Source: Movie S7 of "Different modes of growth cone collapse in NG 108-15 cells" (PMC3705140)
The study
The authors film growth cones, the motile tips of neurites, in cultured NG108-15 neuroblastoma hybrid cells by confocal laser scanning time lapse. They follow actin filaments and microtubules to study how growth cones behave when they are not advancing. Cells were transiently co-transfected with mCherry-LifeAct (F-actin) and EMTB-3XGFP (microtubules).

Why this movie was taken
It is an example of the growth cone position analysis. A single panel shows one channel in greyscale, which by the paper's description of this analysis is F-actin (mCherry-LifeAct). The red mark is the intensity-weighted centre of mass of the growth cone, calculated by software in each frame within a region centred on the previous position; successive positions are kept as a red trace. No drug treatment is mentioned. The printed clock runs from 00:00:00 to 00:10:20 (read as h:min:s), so frames are about 5 s apart. Objective 63x, oil immersion. Scale bar 5 µm.

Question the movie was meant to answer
Does the position of the growth cone change over time and, if so, in which direction, how far and how fast?

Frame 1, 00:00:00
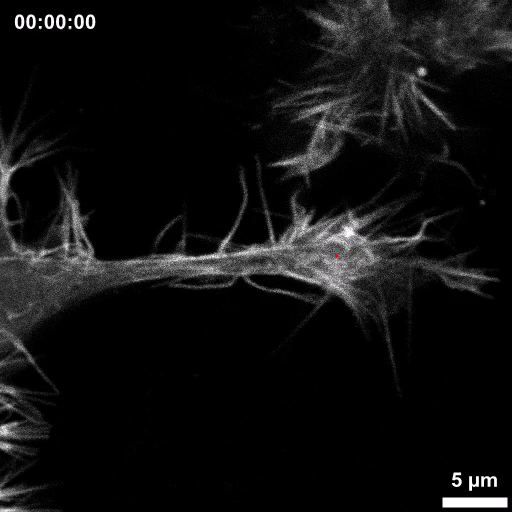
The neurite ends in a spread growth cone, whose F-actin (LifeAct) is arranged as filopodial bundles radiating from a denser core. A shaft of roughly 15 µm links it to a broader region, probably the cell body, and actin runs along the shaft's edges as cortical bundles. In growth cones generally, actin assembles at the leading edge while myosin II and membrane pressure drive it rearward. Adhesions that grip this flow turn it into traction, and microtubules from the shaft follow to consolidate any advance. The cone's position therefore reflects a balance between its own traction and tension in the neurite. The movie tests whether that balance holds the cone still, or lets it advance, retract or wander.

The cone is now well spread and polarised away from the shaft. Filopodia point forward and to both flanks, one of them about 7 µm long, and a bright actin-rich spot sits on the flank facing a neighbouring, filopodia-rich cell. Thin protrusions also leave the shaft, some bent or lying alongside it, so protrusion is not confined to the tip. The centre of mass lies in the dense core; because it is weighted by F-actin, redistribution of actin could shift it without the whole cone moving. One frame cannot show whether the cone is advancing or paused.

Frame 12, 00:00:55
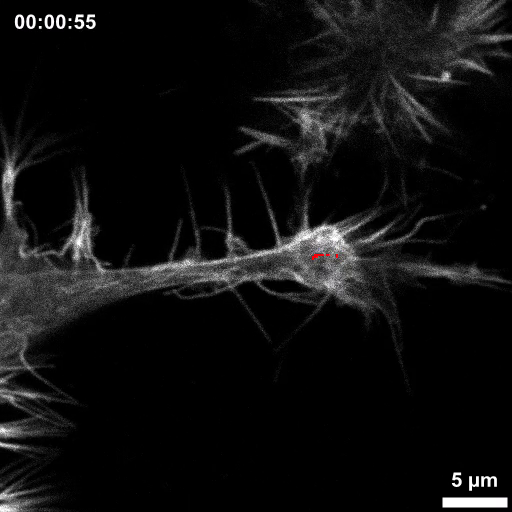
The growth cone is contracting toward its shaft rather than advancing, yet its most forward filopodia are still growing. Its actin core rounds up and its front edge recedes by roughly 1-1.5 µm, while the forward bundle lengthens by about 1 µm to the edge of the field by about 0:45 and the long flank filopodium stays extended. This looks like rearward collapse of the core under filopodia that keep assembling actin at their tips, probably because actomyosin contraction now exceeds the grip of adhesions under the core; disassembly at the core's front edge could contribute.

The centre of mass moves about 1.9 µm shaftward, but over 1 µm of that falls in the first 10 s, when the core's edge barely moves. That early jump is probably largely the tracking region settling, so the core's slower retreat is the safer measure.

At the start a protrusion from the cone's flank and one from a lobe of the neighbouring cell face each other across a narrow gap. Within 5 s they join into a thin strand, which then straightens, suggesting contact and perhaps tension. The cone is not drawn sideways, so the neighbour is not evidently pulling it; whether contact triggered the contraction is unknown.

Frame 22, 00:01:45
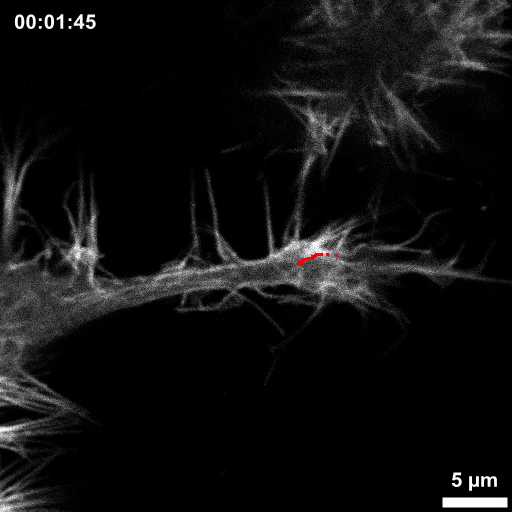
The growth cone keeps retracting along its shaft, and its rounded core flattens into a taper continuous with the thickened neck. F-actin near the neighbour-facing flank is drawn into converging bundles, as expected if contraction gathers the network while the forward bundle stays extended, probably anchored.

The centre of mass moves a further 1.1 µm shaftward without a jump, about 1.4 µm/min. It now sits behind the densest actin, so its tracking region may be taking in the shaft and exaggerating the distance. However, the root of the strand to the neighbour also slides back by about 0.9 µm, and the nearest shaft filopodia shift at their bases too, so real structures are moving. Shortening of the distal shaft or rearward flow of its cortex could explain this.

The strand tilts and thickens while its far end stays at the neighbour's lobe, so contact persists without halting retraction. The long filopodium on the opposite flank shortens and curls, probably having lost its grip.

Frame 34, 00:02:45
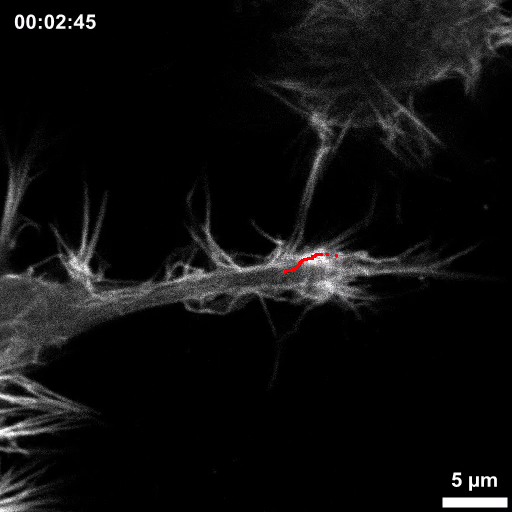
The growth cone is now compacting sideways more than it is retreating along its axis. Its flanks draw in and the neck narrows, while its F-actin gathers into two dense patches that stay close to where they were, as expected if contraction continues against remaining forward anchorage. The forward bundle persists, though the cone's side filopodia thin out.

The centre of mass nevertheless moves another 1.3 µm shaftward, speeding up after the first 10-20 s, and now lies clearly behind the dense actin. This increasingly looks like the tracking region sliding into the shaft, so it probably overstates retraction. The strand's root hardly moves back, and a shaft filopodium on the far side shifts its base toward the cone, arguing against uniform rearward sliding of the shaft.

The strand lengthens and straightens as the neck shifts away from the neighbour, whose lobe condenses, suggesting tension at the contact. Beside it, a shaft filopodium kinks, folds within about 20 s and merges with the strand's root, probably after losing tip anchorage.

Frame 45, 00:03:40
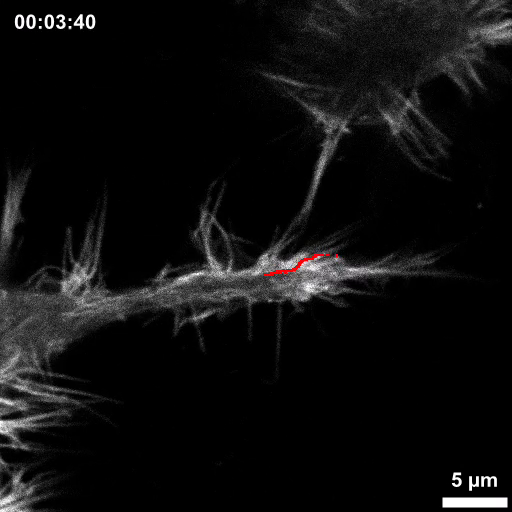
The growth cone is retracting again, now as a coherent unit. Its F-actin patches shift about 1 µm shaftward and begin to merge, and its forward bundle shortens, as expected if front anchorage is weakening under continued contraction. The centre of mass recedes steadily by about 1.6 µm (1.7 µm/min). It still lies behind the densest actin, so it may overstate the distance, but the core's movement shows the last minute's track is not merely the tracking region sliding into the shaft.

The strand's root also slides back by well over 1 µm while the neighbour's lobe shifts the opposite way. The strand lengthens and bends, so it is probably yielding or joining a cone filopodium rather than acting as a taut tether.

The shaft stays protrusive: a thin filopodium appears on its far flank within 10 s and persists, while a nearby actin loop opens into separate projections. Retraction thus coexists with local actin assembly, arguing against general F-actin loss.

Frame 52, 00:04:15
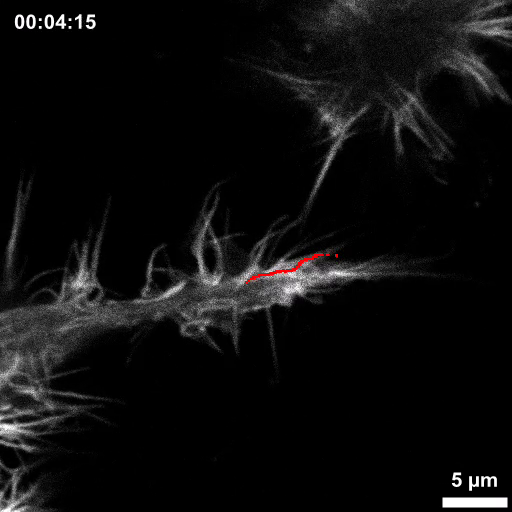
The growth cone keeps retracting, and faster. Its F-actin patches move about 1 µm shaftward, while the centre of mass recedes about 1.5 µm (roughly 2.5 µm/min), so the track still somewhat exaggerates the retreat. The distal shaft moves too: the base of its long far-flank filopodium slides back nearly 1 µm while the tip barely shifts, tilting it. This fits shortening or rearward flow of the shaft cortex past an adherent tip. The faint forward tip also stays nearly in place, so the front is probably being drawn into a trailing fibre.

The link to the neighbour is coming apart. Within 5 s its cone end opens into separate strands, which become curved filopodia, leaving a straight strand held by the neighbour and at most a thin connection. It was probably two overlapping protrusions, their contact too weak to stop retraction.

Meanwhile, a low protrusion on the shaft rises into a hooked arch, by new growth or by buckling and lifting as the cortex shortens.

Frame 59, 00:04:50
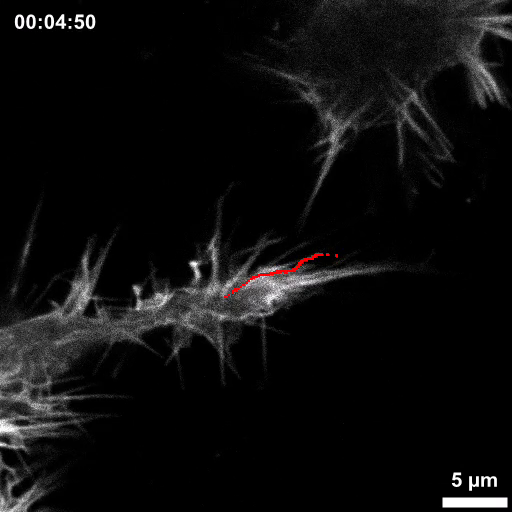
The growth cone retracts faster still, and the neurite behind it is now clearly shifting sideways, away from the neighbour. The centre of mass moves about 2 µm (3.4 µm/min) and the dense actin follows by roughly 1.5 µm, so most of this displacement is real. The proximal shaft and the near edge of the broader region move sideways by up to about 0.9 µm, and the shaft nearer the cone by less. The neighbour's lobe moves less than half as far as the proximal shaft, so field drift does not explain this. Contraction along the neurite is probably straightening it, perhaps helped by the far-flank filopodia, which are now straighter with tented, web-like bases. The front trails as a smooth, curved, tapering bundle.

On the neighbour-facing side, the hooked arch turns angular by 10 s and then collapses into a stub. One arm of the nearby loop kinks, shortens and ends in a dense actin knob, while the other stays upright. This suggests filopodia buckling and folding after losing tip anchorage.

The cone's last thin contact with the neighbour parts by about 4:40. The neighbour's strand stays straight afterwards, supporting separate overlapping protrusions.

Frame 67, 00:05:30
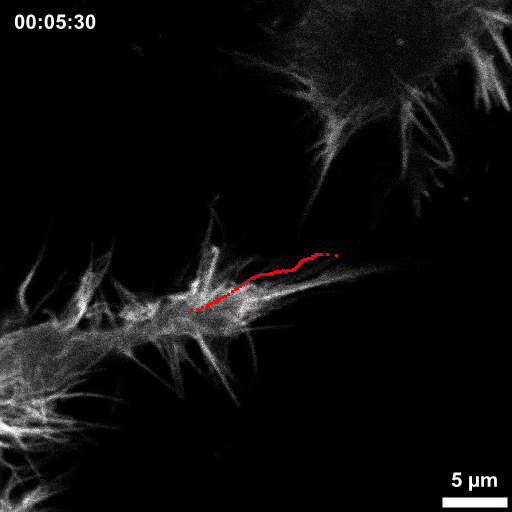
The growth cone is still accelerating in retreat, as expected if contraction and neurite tension increasingly outweigh its adhesions. Its centre of mass recedes about 2.9 µm (4.3 µm/min, fastest in the last 15 s), and its dense actin follows by roughly 2 µm, so most of the movement is real. The front bundle thins while its faint end stays far forward, which suggests a trailing fibre that still holds at its tip. The shaft shifts about 1 µm further from the neighbour, whose lobe stays nearly still.

On the far flank, adjacent filopodia align into one thick, straight bundle within 20 s. It then lengthens outward as its base moves shaftward, so it may be helping to pull the neurite sideways, though growth or sliding could also explain this. The more distal filopodium bows, probably because it is slack.

Facing the neighbour, the actin knob sinks toward the cortex. The upright filopodium separates into a short, blunt rod and thinner strands, probably because part of its actin core loses tip anchorage and draws back.

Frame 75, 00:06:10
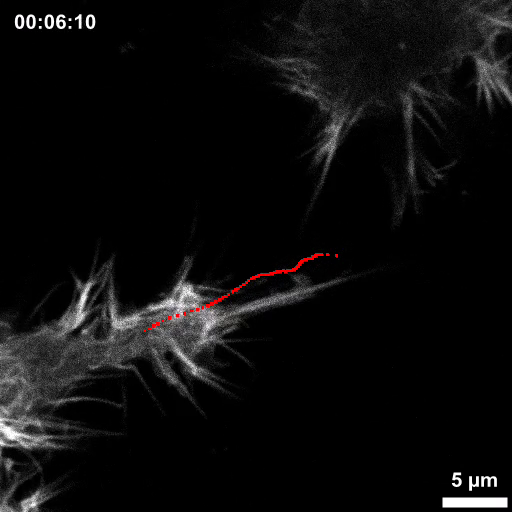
The neurite is shortening rapidly, though its retreat eases late in the interval. The centre of mass recedes 4 µm, at about 7 µm/min for the first 20 s and then about 4.8 µm/min. The dense actin front follows by roughly 3 µm and slows likewise, from about 6 to 4 µm/min, so both the movement and its easing are real. The filopodial fan nearer the broader region barely shifts its base, so the shaft between is being consumed rather than sliding as a whole. It also looks slightly wider, as expected if cytoplasm is pushed back into it. Whether the easing reflects spent tension or renewed grip cannot be told.

Facing the neighbour, the short rod curls at its tip into a loop and collapses onto the cortex within about 25-35 s. The cortical actin behind it becomes a straighter, denser cable, probably reflecting contractile alignment. On the far flank, one filopodium kinks as its proximal part folds along the shaft while its distal part stays extended, consistent with a held tip.

The trailing fibre remains, and a small actin-containing protrusion appears on its side late in the interval.

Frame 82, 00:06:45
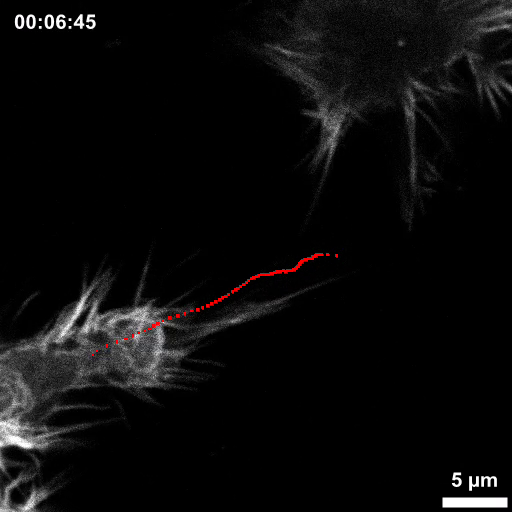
The growth cone is being reeled almost into the broader region, and its retreat accelerates again. The centre of mass recedes about 4.4 µm, rising from roughly 6 to 10 µm/min by 6:40, with a slower last step. The actin-rich front follows by about 4 µm or slightly more, at a steadier 8 µm/min or so, so most of this is real. The track's last slow step is not a slowing of the cone: its tracking region, roughly 15 µm across judging from the track, is now reaching the field edge.

The remaining shaft is consumed, and the cone rounds into a bulb rimmed by cortical actin with arcs inside, probably as contraction compresses cytoplasm into a shorter, wider stub. The filopodial fan, whose base barely shifted before, now slides shaftward and its spread arms close together, so retraction has spread into its part of the shaft.

The trailing fibre bends near its root, frays into strands and its visible tip recedes by about 3 µm, suggesting that its front anchorage is failing, although fading may exaggerate this. Far-flank filopodia swing to point forward, as expected if their bases are dragged back faster than their tips.

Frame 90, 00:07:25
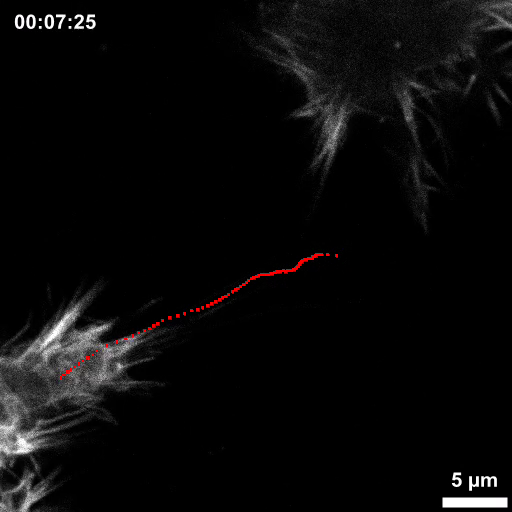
The growth cone keeps merging into the broader region, and its retreat now slows. Its actin-rimmed front recedes nearly 4 µm, at about 7 µm/min until 7:05 and then at about 3.5-4.5 µm/min. The centre of mass recedes only about 3 µm, slowing from roughly 5 to 3 µm/min. It now lags the front because its tracking region overlaps the field edge, which cuts off actin behind the cone, so the track understates the retreat. The real slowing may mean that little shaft is left to shorten or that compressed cytoplasm resists, but neither is visible. The broader region's bright edge stays nearly in place, confirming that the stub is shortening.

The trailing fibre loses most of its F-actin over the first 25 s or so, leaving a short root and at most a faint trace. Its actin may have depolymerised or been drawn back, though loss of focus is possible. Retreat does not speed up as the fibre fades, so it was probably not a major restraint by then.

On the neighbour-facing flank, filopodia converge into one thick bundle whose base slides back further than its tip. The front rim becomes ragged by 7:20 but still bears filopodia, so F-actin is not lost generally.

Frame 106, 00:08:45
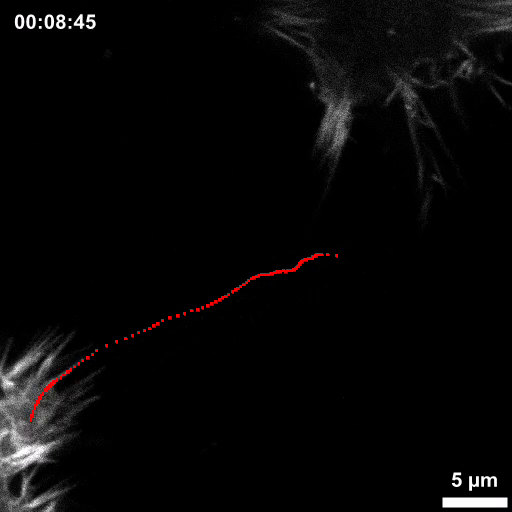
The growth cone is being absorbed into the broader region, and its rounded, actin-rimmed front turns into a thin veil ribbed by filopodia. The bright rim dissolves within about 10-20 s after 7:25, leaving diffuse actin between a fan of filopodia, as expected if the compressed cortex relaxes or its actin is rebuilt into bundles.

The centre of mass slows to roughly 2 µm/min by 8:05, then moves at about 3-3.5 µm/min, covering some 4 µm. The veil's front recedes by about 5 µm or more, mostly after 8:05, while the bright far-flank actin stays within about 1 µm, so the stub is still shortening. The renewed speed argues against a simple stall as the shaft runs out.

The track now turns along the broader region's edge. The front itself also draws back toward the far flank, but less steeply. The rest of the turn probably comes from dense far-flank actin and from the field edge, which cuts off signal behind the cone so that the track cannot follow it further inward.

The foremost filopodial tips retreat about 3 µm with the front after 8:05, unlike the earlier held tips, suggesting weaker adhesion. On the neighbour-facing flank, the thick bundle opens from 8:20 into separate filopodia around a dense basal node, perhaps as its crosslinked actin is pulled apart.

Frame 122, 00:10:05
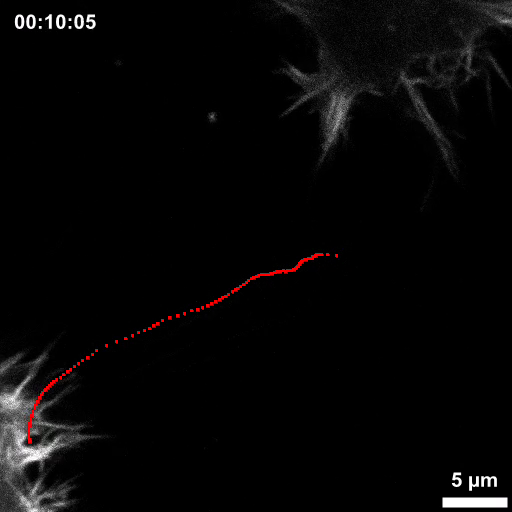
The growth cone has nearly finished merging with the broader region, and its visible retreat comes almost to a stop. The centre of mass moves only about 1.8 µm. It nearly pauses around 9:05-9:15, resumes at about 2 µm/min until 9:40, and is almost still after 9:55. The diffuse actin between the filopodia follows a similar course, drawing back by about 2 µm in all and hardly at all after 9:40, so the stop is seen in the cell as well as in the track. However, the track now runs along the region's edge into a dark gap beside the dense far-flank actin. There the field edge cuts off everything further inward, so its course no longer reports a pulling direction, and withdrawal out of view could continue.

What remains is reorganising. On the neighbour-facing side, the bundles thin to a forked filopodium whose base recedes more than its tip, probably because the tip still adheres. The far-flank bundle instead extends about 2.5 µm outward, mainly between 9:10 and 9:40, by assembly or by alignment of existing filopodia.

The neighbour grows a new fan of roughly 3-4 µm filopodia from about 9:10, so it remains protrusive while this neurite is withdrawn.

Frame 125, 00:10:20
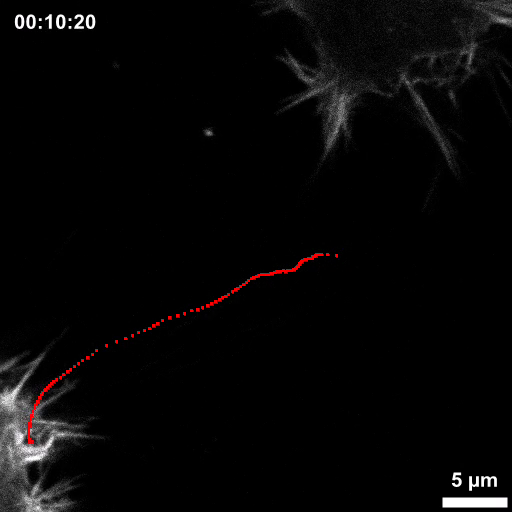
The growth cone has stopped retreating as a measurable unit, while its remaining F-actin keeps rearranging. The centre of mass stays within about 0.2 µm, with a slight last shift outward that is too small to call re-advance. On the far flank, the bundle's broad, web-like base condenses over 10-15 s into a sharply bent cable and its visible tip recedes by under 1 µm. This is probably bundling plus buckling as the surrounding veil withdraws. The neighbour-facing forked filopodium becomes a single straighter strand, consistent with pull against a tip that still holds. The neighbour keeps its filopodial fan.

Over the whole movie, the growth cone retracts about 28 µm net toward the broader region in 10 min, averaging about 2.7 µm/min and peaking at 8-10. Tracking settling inflates this by about 1 µm at the start, while the field edge hides the last part and shortens it, perhaps by a similar or larger amount. Filopodia persist throughout, so non-advance here means active retraction with a working actin system, probably driven by contraction overcoming adhesion, though neither was measured.

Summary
A growth cone holds its position when its grip on the substrate balances actomyosin contraction and tension in the neurite. Here that balance fails and the neurite is withdrawn. At 0:00 the cone is spread and bears filopodia. By 0:55 its F-actin core rounds up and recedes while its foremost filopodia still lengthen. Until about 2:45 retreat is slow and mixed with sideways compaction. From 3:40 the core moves back as a unit, and its link to the neighbouring cell opens soon after and parts by about 4:40. The shaft also swings sideways, clearly so by 4:50, and the front is drawn into a trailing fibre. Between 5:30 and 7:25 the shaft is consumed and the cone becomes a blunt, actin-rimmed bulb, while the fibre loses its F-actin signal. The rim then dissolves into a filopodia-ribbed veil, the cone merges with the broader region, probably the cell body, and visible retreat stops near 10:00. Filopodia persist throughout, so the actin machinery is not generally lost. Contraction overcoming adhesion is the likely driver, but neither force was measured. In other growth cones, RhoA causes collapse and neurite retraction through actomyosin contraction (PMC4549648). Microtubules are not shown here; in another movie of this study they withdraw as a compact mass behind the F-actin of a retracting cone.

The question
Yes. The growth cone retracts toward the broader region, with no sustained advance. Its F-actin centre of mass ends about 28 µm from its start after 10 min 20 s, averaging 2.7 µm/min. Net displacement is about 4 µm by 2:45, 12 µm by 5:30 and 24 µm by 7:25. The mean rate thus rises from 1.5 to 2.9 to 6 µm/min. The track peaks near 10 µm/min at about 6:40, when the cone's own front moves at about 8 µm/min, before slowing to a stop. In a companion movie of the same analysis, a cone that stays spread wanders less than 3 µm in 16 min, so the method does not by itself produce such a track. The movie answers clearly on direction and the acceleration, but only partly on exact distance. The first 10 s and the 2:45 interval overstate retreat through tracking. After about 6:45 the field edge cuts off actin behind the cone, so the track lags the front, turns too sharply and cannot show withdrawal out of view.

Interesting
1. Retraction accelerates until about 7:00, then slows unevenly, with a brief lull near 6:00 and a recovery after 8:05. Adhesions may fail progressively, each loss loading the rest. The acceleration and some slowing are also seen in the cone's front, so both are well supported, but the cause is a guess. Test: image paxillin with traction force microscopy, inhibit myosin II with blebbistatin, and keep the whole cell in view.

2. Shaft filopodia kink, fold or curl into the cortex (2:45, 4:50, 6:10), while others keep their tips and tilt. Tip adhesion may decide whether a filopodium is reabsorbed or briefly resists. In other cells, filopodia also buckle through twist built up in their actin shaft (PMC8960877), so lost anchorage is not the only explanation. I am confident of the shape changes, less so of buckling, since movement out of focus could mimic it. Test: fast three-dimensional imaging with a tip-adhesion marker, and laser cutting of filopodia.

3. Contact with the neighbour forms by 0:05, before most of the retreat, and parts by about 4:40; the neighbour stays protrusive. This could be contact-triggered retraction, but the timing in one cell may be coincidence, so confidence is low. Test: compare retraction frequency in contacting and isolated cones, or bring cells into contact by micromanipulation, while imaging RhoA activity.

